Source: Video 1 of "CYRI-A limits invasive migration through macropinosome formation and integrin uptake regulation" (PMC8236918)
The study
The authors examine CYRI-A, a little-studied relative of CYRI-B, a protein already known to bind the small GTPase RAC1 and oppose actin assembly driven by the Scar/WAVE complex. They use cultured mammalian cells and live imaging.

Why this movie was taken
Little was known about where CYRI proteins are in living cells. GFP was inserted inside CYRI-A, after proline 16 (P16-GFP-CYRI-A, cyan in all clips). Clip 1: HEK293T cells, cyan only, scale bar 10 µm. Clip 2: a COS-7 cell, cyan only. Clip 3: a COS-7 cell also expressing mCherry-RAB5A (magenta), an early endosome marker. Clip 4: part of a COS-7 cell given fluorescent 70 kD dextran (magenta), a marker of fluid taken up from outside; panels are cyan, magenta and merge, scale bar 3 µm. Airyscan confocal imaging, 9 s per frame, played at 10 frames per second. Arrowheads are the authors' marks. Labels name each clip.

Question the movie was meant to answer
Where is CYRI-A in living cells, how does its distribution change over time, and how does its signal relate in space and time to RAB5A and to dextran?

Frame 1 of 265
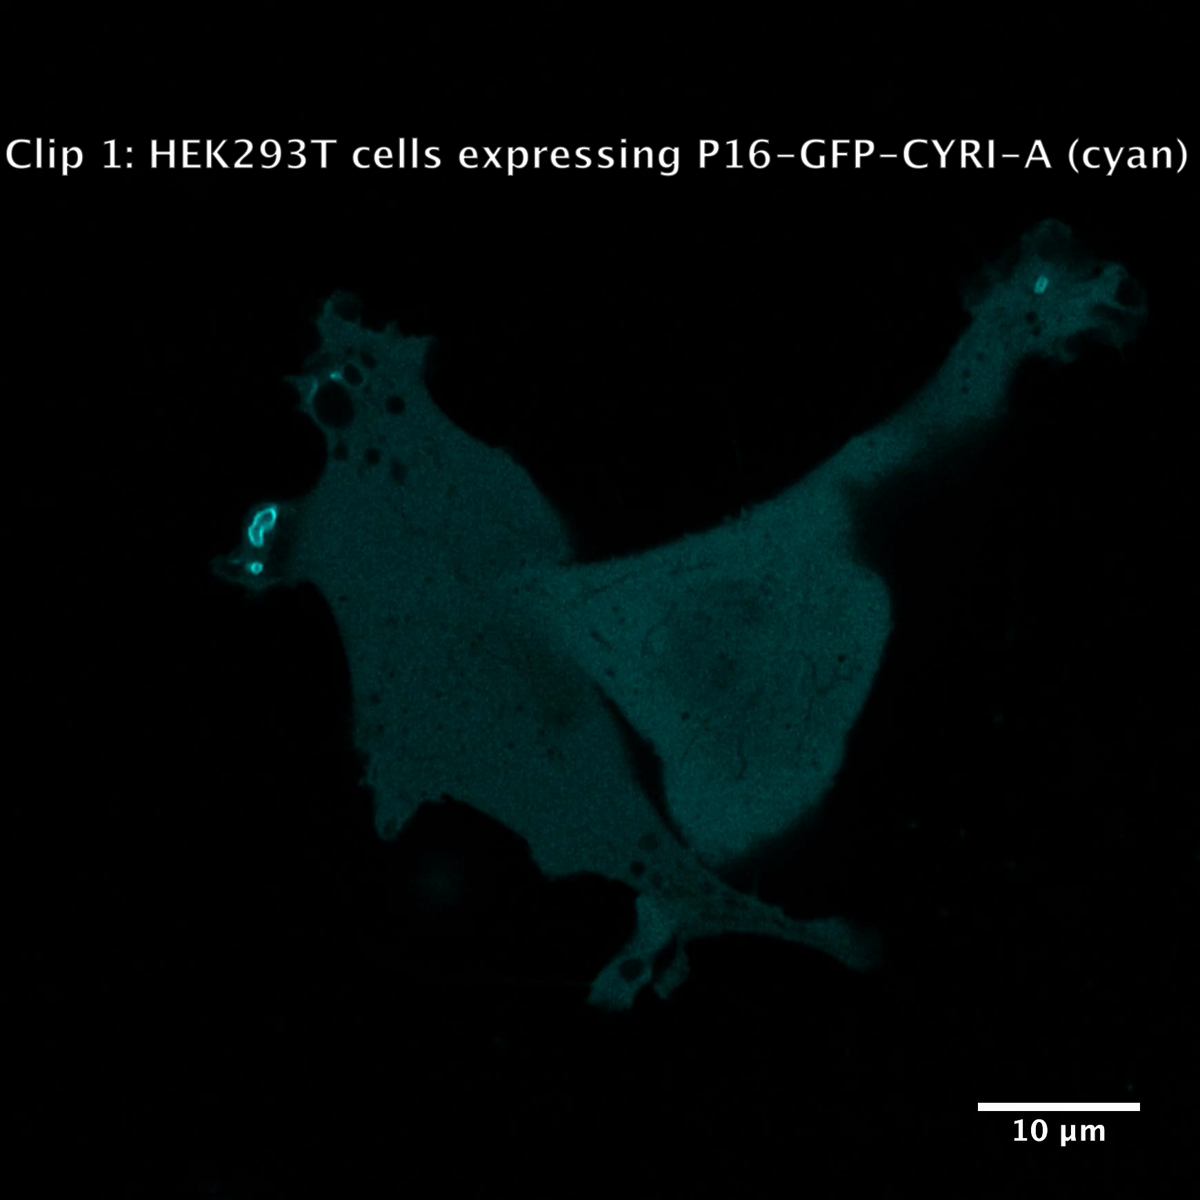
CYRI-A in these HEK293T cells is split between a large cytosolic pool and a few membrane compartments where it is highly concentrated. RAC1 that is active at the plasma membrane normally switches on Scar/WAVE, which drives Arp2/3 to build the branched actin of lamellipodia and ruffles. Ruffles can fold over and seal, taking in fluid as macropinosomes, and RAC1 signalling generally has to fall as they close and mature. A RAC1-binding antagonist such as CYRI-A could act at that step. The movie asks where and when CYRI-A gathers, and later compares it with RAB5A and dextran. GFP was inserted after proline 16, probably to leave the extreme N terminus free for lipid modification and membrane binding.

At this moment GFP-CYRI-A fills both cell bodies evenly, but it outlines an irregular, micrometre-sized compartment and a small ring in one cell's side protrusion, and a small elongated ring at the tip of the other cell's long, ruffled extension. Nearby round vacuoles exclude the protein and mostly lack a bright rim, so CYRI-A marks only some compartments, perhaps at one stage of their life. Their peripheral position and size suggest macropinosomes, but this clip has no cargo or endosome marker to confirm that, and one frame cannot show recruitment or loss.

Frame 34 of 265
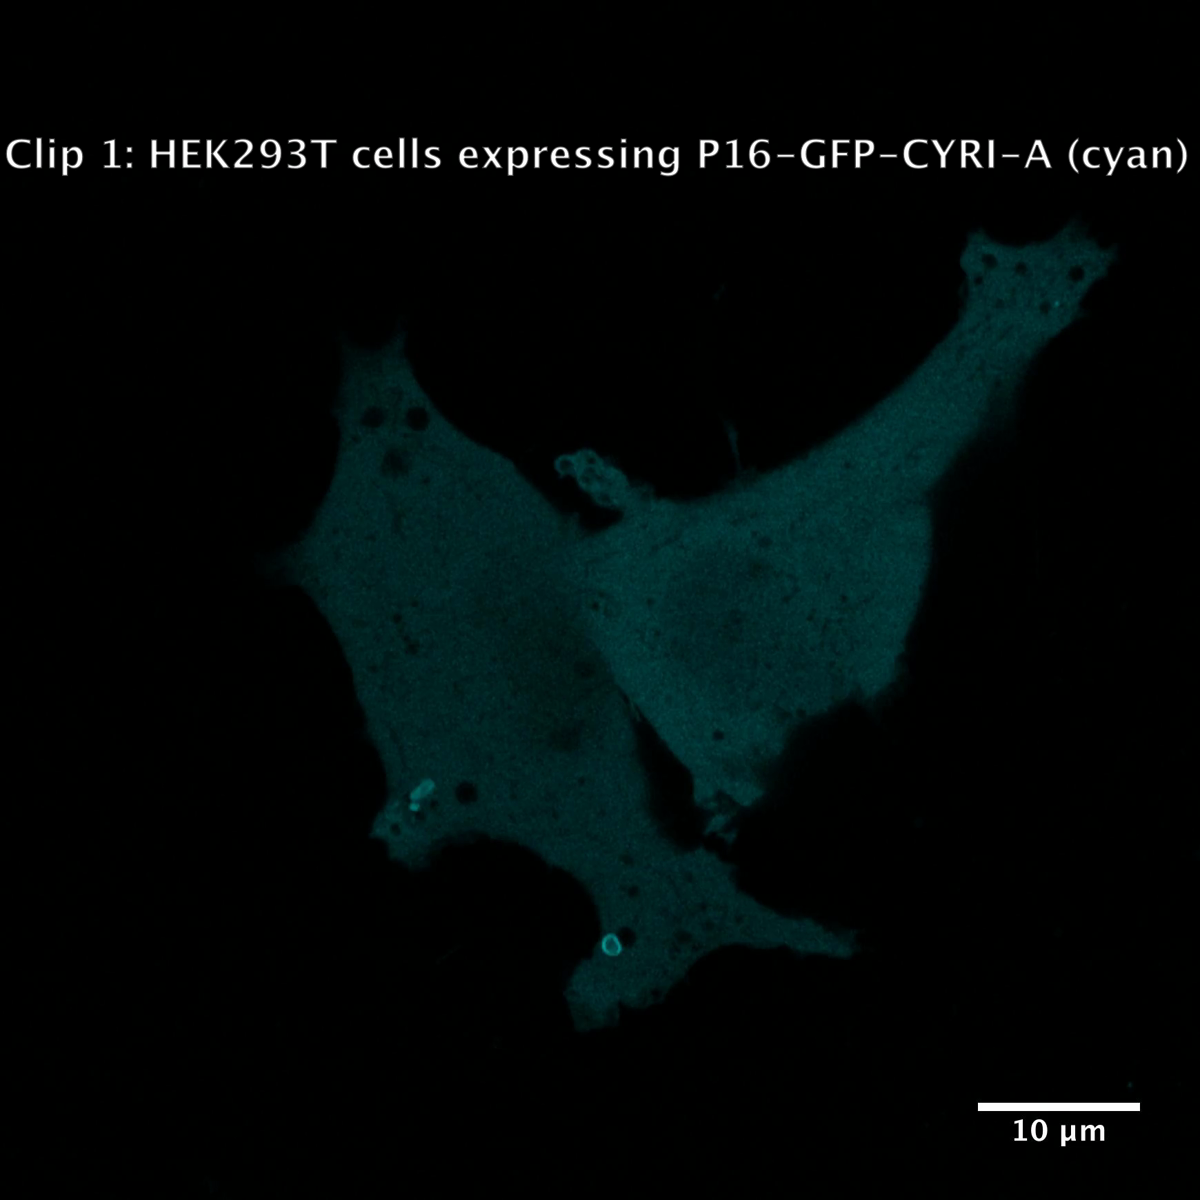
CYRI-A loads onto compartments at the cell edge and leaves each one again within about a minute, while the cytosolic pool stays almost steady. In the left cell's upper protrusion, the vacuole of 2 to 3 µm that was nearly bare at the start had a complete thin rim by frame 4 and a rim about three times brighter than the cytosol at frames 7 and 8. It pinched in the middle at frame 9 and had given way to bare, sharply outlined vacuoles at frame 10. The marked stage lasted about 54 s, and because the vacuoles stay in view, CYRI-A probably left the membrane rather than the focal plane. A missing rim can therefore mean a stage before recruitment as well as after it. The bright ring in the side protrusion faded the same way by frame 5, leaving a dark hollow.

A ruffle on the same upper protrusion shows what comes first. Its thin loops carried little CYRI-A at frames 20 to 24, brightened as they closed up at 25 and 26, became two intense rings at 27 to 29 and were two bare vacuoles about 1 µm wide by frame 32. Recruitment therefore follows folding and probably peaks around cup closure, when RAC1 activity should be falling; in macrophages, light-activated RAC1 has to be switched off before cups can close (PMC8203412). Rings keep arising at the left cell's lower corner and lower protrusion, while the fresh ruffle between the cells still carries little CYRI-A. Identity as macropinosomes remains inferred.

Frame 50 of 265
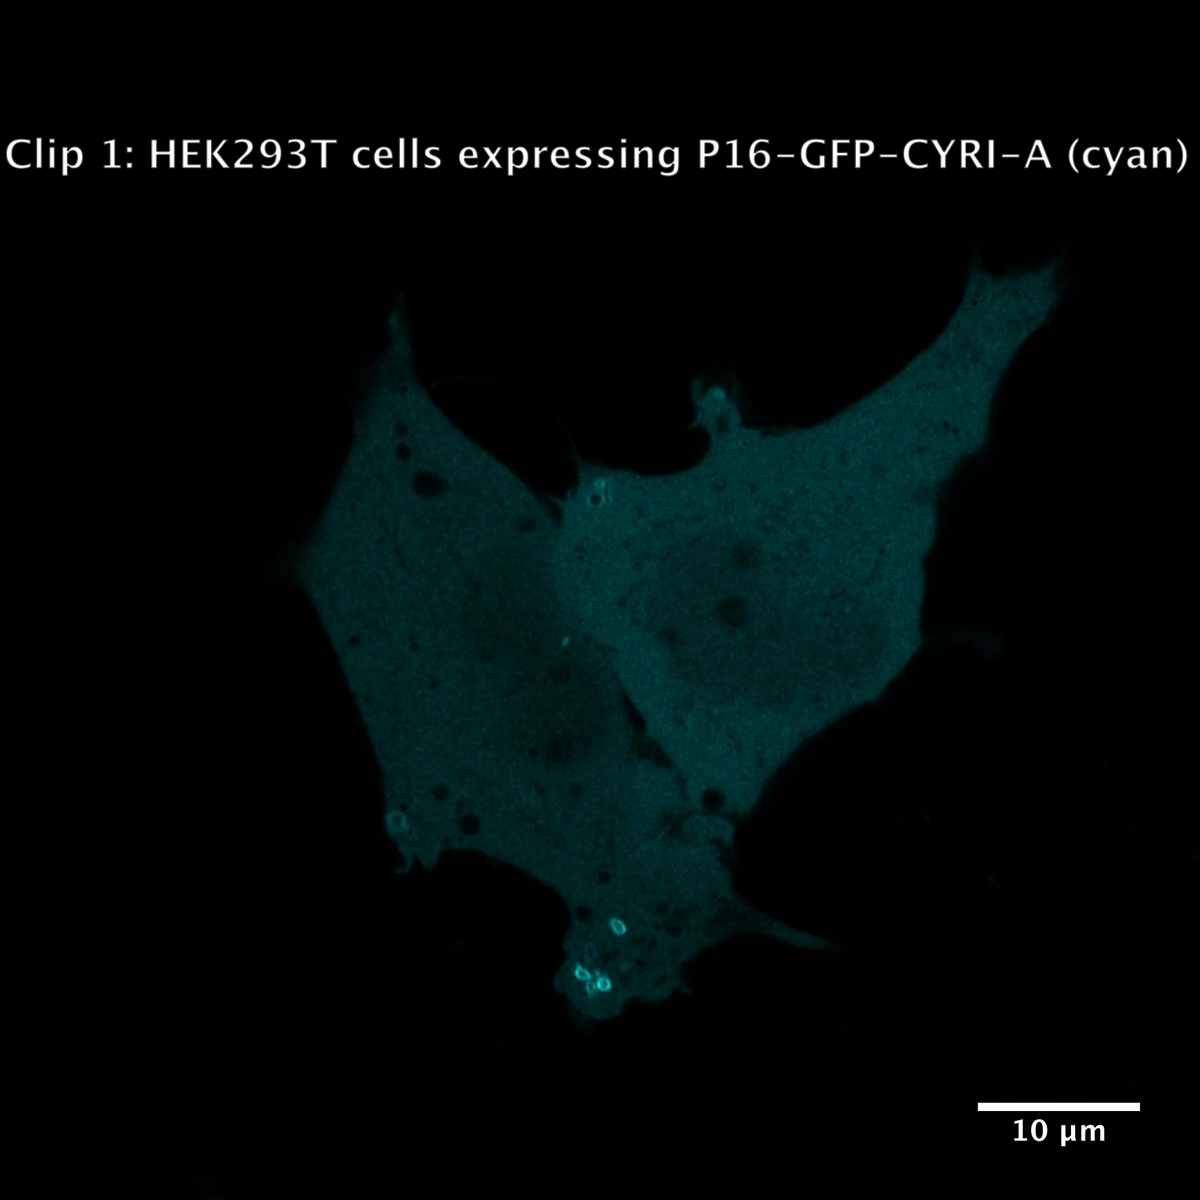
A second ruffle repeats the order of events: CYRI-A concentrates after the protrusion folds back, not while it extends. The ruffle at the junction of the two cells carried only faint CYRI-A along its looped membranes as it folded, and it was still weakly labelled at frame 43, when it had already collapsed onto the edge. One frame later, within 9 s, intense irregular rings stood there. They peaked at frames 45 and 46, resolved into two at 47, had lost more than half their brightness by 48, and are now dim, small rings just inside the cell margin.

This strengthens the idea that recruitment is a sharp step around cup closure, where blocking RAC1 would stop Scar/WAVE-driven actin assembly. The bright phase lasts about 40 s, much like the one on the earlier rings. A neighbouring ruffle on the right cell's upper edge grew into a long loop up to frame 43, then folded and shortened, and CYRI-A is now modestly enriched at its tip, without a ring. The left cell's lower protrusion holds several bright rings, so formation there continues. Sealing itself still lacks a fluid marker.

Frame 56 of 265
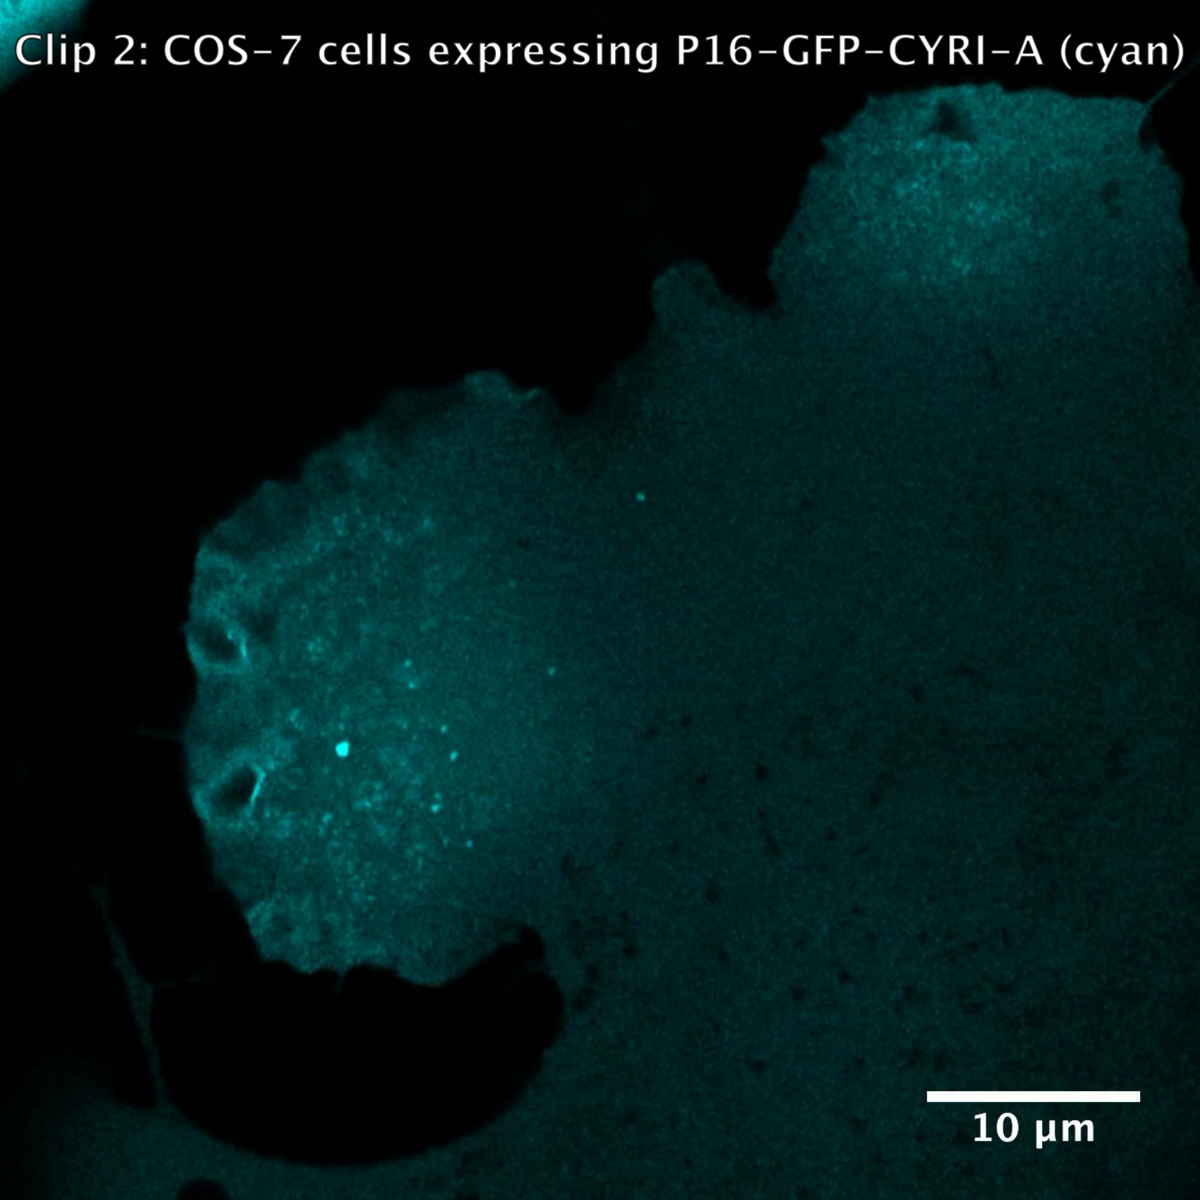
A different cell type, COS-7, is now shown, so nothing here continues from the HEK293T cells. The same division holds, with a diffuse CYRI-A pool plus concentrated membrane sites, and these again lie where the edge is active. In the broad lobe on the left, two irregular hollows 2 to 3 µm across sit just behind the margin. CYRI-A lines them unevenly, most strongly along the side facing the cell body. They are probably macropinocytic cups or newly closed macropinosomes. Partial lining could mean that recruitment starts at the cup's inner wall before the compartment rounds up, but one frame cannot show closure, and gaps between folded ruffles would look similar.

Further in, CYRI-A marks scattered puncta and one intense spot about 0.7 µm wide, perhaps small or shrunken endocytic compartments, or aggregates. Small dark vacuoles deeper in the cell lack a rim, as in the HEK293T cells. The lobes' brighter haze may partly reflect cell thickness and focus.

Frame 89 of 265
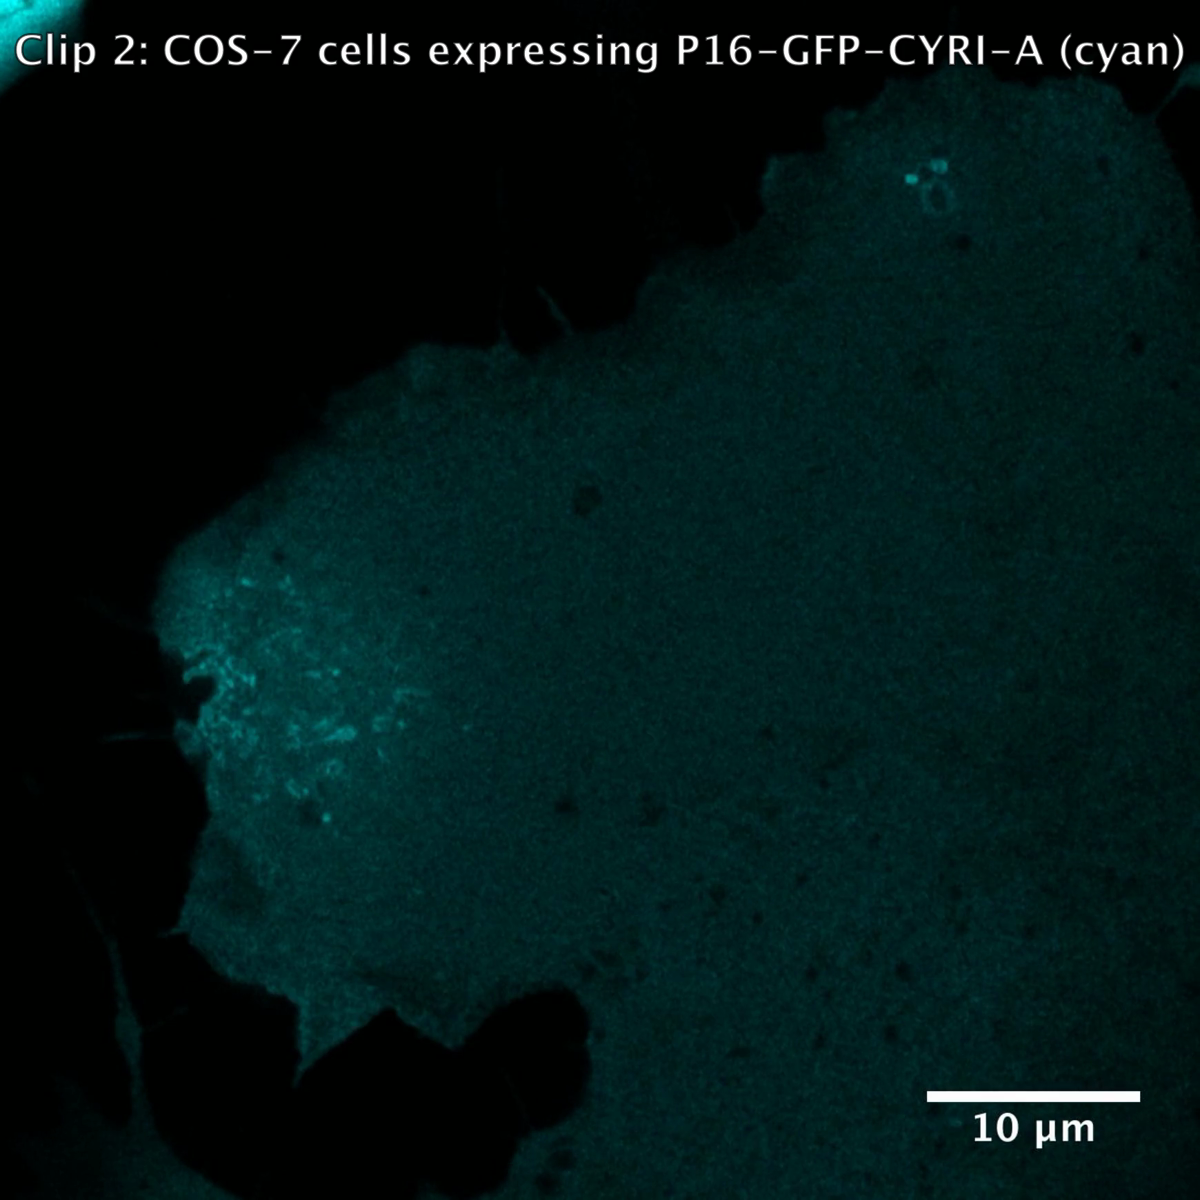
CYRI-A works at two sites in this COS-7 cell: the walls of cups at the margin and internal compartments. At frame 72 a thin ruffle arched over a gap about 3 by 4 µm at the main lobe's margin, and CYRI-A lined the jagged inner wall far more than the arch. The arch had opened by frame 73, yet the exposed wall stayed lined to frame 77, so enrichment does not need a closed compartment. It fits a RAC1 antagonist acting at the cup's base, where protrusion has ended, although membrane folding could add signal.

In the second lobe, rings appeared where no hollow had been visible: none at frame 73, two at 74 and a tight cluster of about eight by 77 to 78. They probably formed on the cell's upper or lower surface, out of this plane. Their signal peaked at frame 79, halved by about 84 to 85 and is now almost gone, so the whole stage took a little over two minutes. Tubules grew from the cluster at its brightest, one reaching about 8 µm at frame 81.

In the main lobe, a bright body bore tubules several micrometres long from frame 81 to 88 and dwindled to a faint remnant, and other tubules lay nearer the margin. The first intense spot also put out a thin tubule at frames 58 to 62 before fading by 66, which argues against an aggregate. CYRI-A probably stays on tubules that recycle membrane; in other cells, macropinosome tubules carry recycling cargo (PMC8325962), but no cargo is imaged here.

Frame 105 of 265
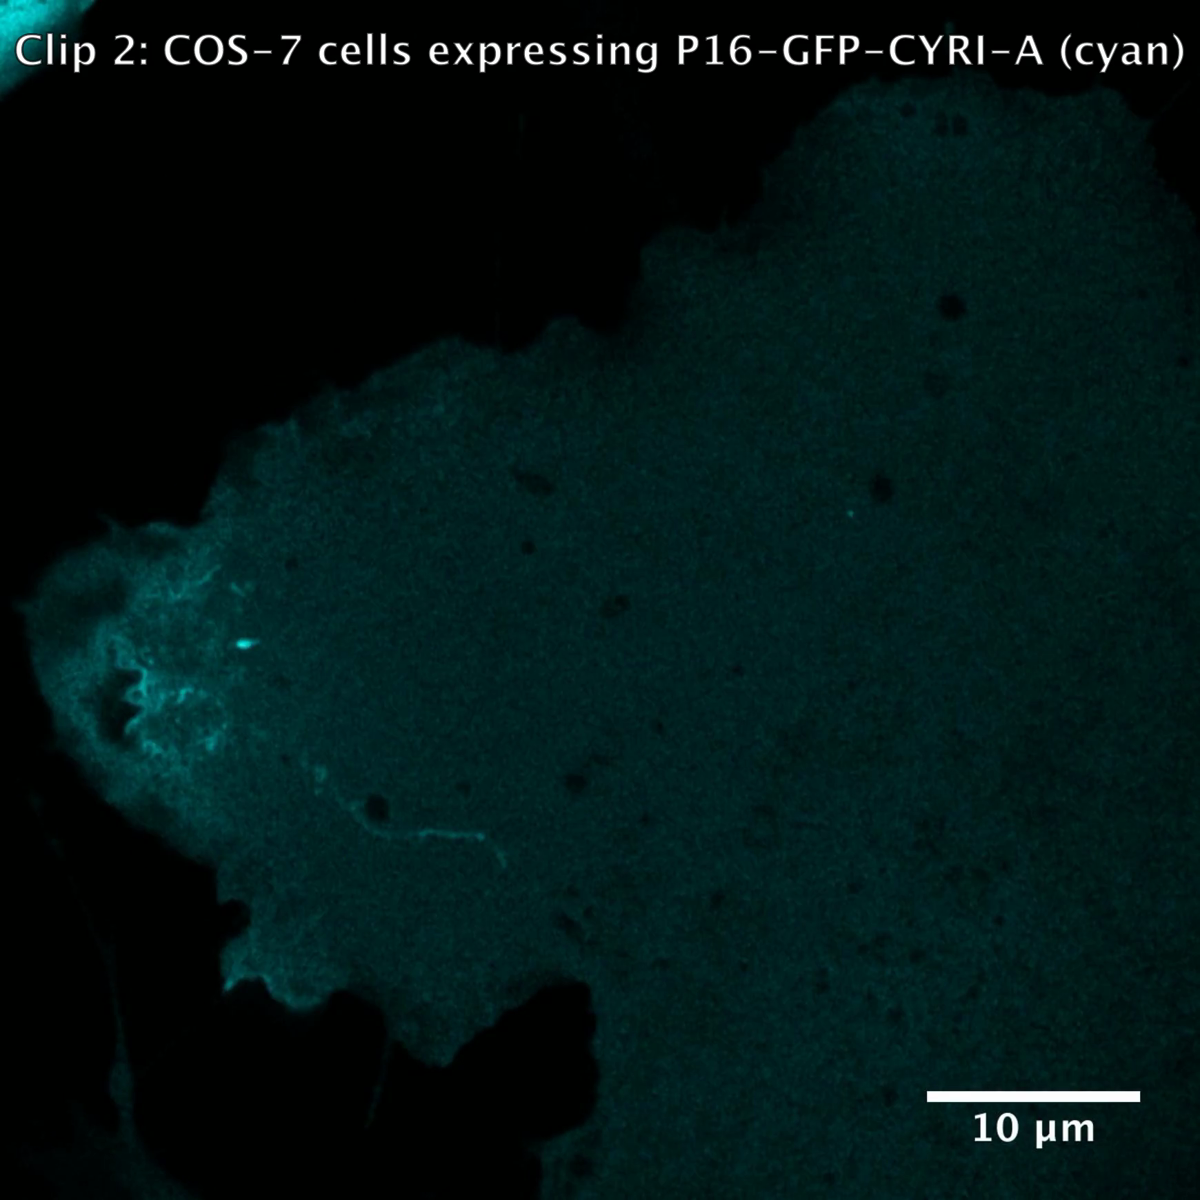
CYRI-A passes from a compartment into tubules as that compartment is used up, supporting the idea that tubules help dismantle it. At frame 94, a thin ruffle arched around a gap at the main lobe's margin, with CYRI-A strongest on the inner wall, and by 97 it lined most of a narrower hollow. At frame 98 an intense oval ring, about 1 by 1.6 µm, stood some 3.5 µm further in. The hollow was still open to the outside then, so the ring is not simply that cup after sealing; it may have pinched off the inner wall or come from above or below the plane.

The ring had a tubule by frame 99 and several branched ones at 100. At 102 it carried two, about 6 and 9 to 10 µm long, and by 103 the ring itself had collapsed, so its dismantling took under a minute. The longer tubule's tip advanced at roughly 0.2 to 0.35 µm/s and bent beside a CYRI-A-free vacuole. That suits motors pulling along a curved microtubule, although neither is labelled. The tubule has since dimmed and now looks broken into pieces, perhaps by scission, though focus could hide parts of it.

New hollows opened at the margin by frame 101. CYRI-A first surrounded the larger one, and its jagged inner wall is now brightest, so the uneven lining of cups recurs.

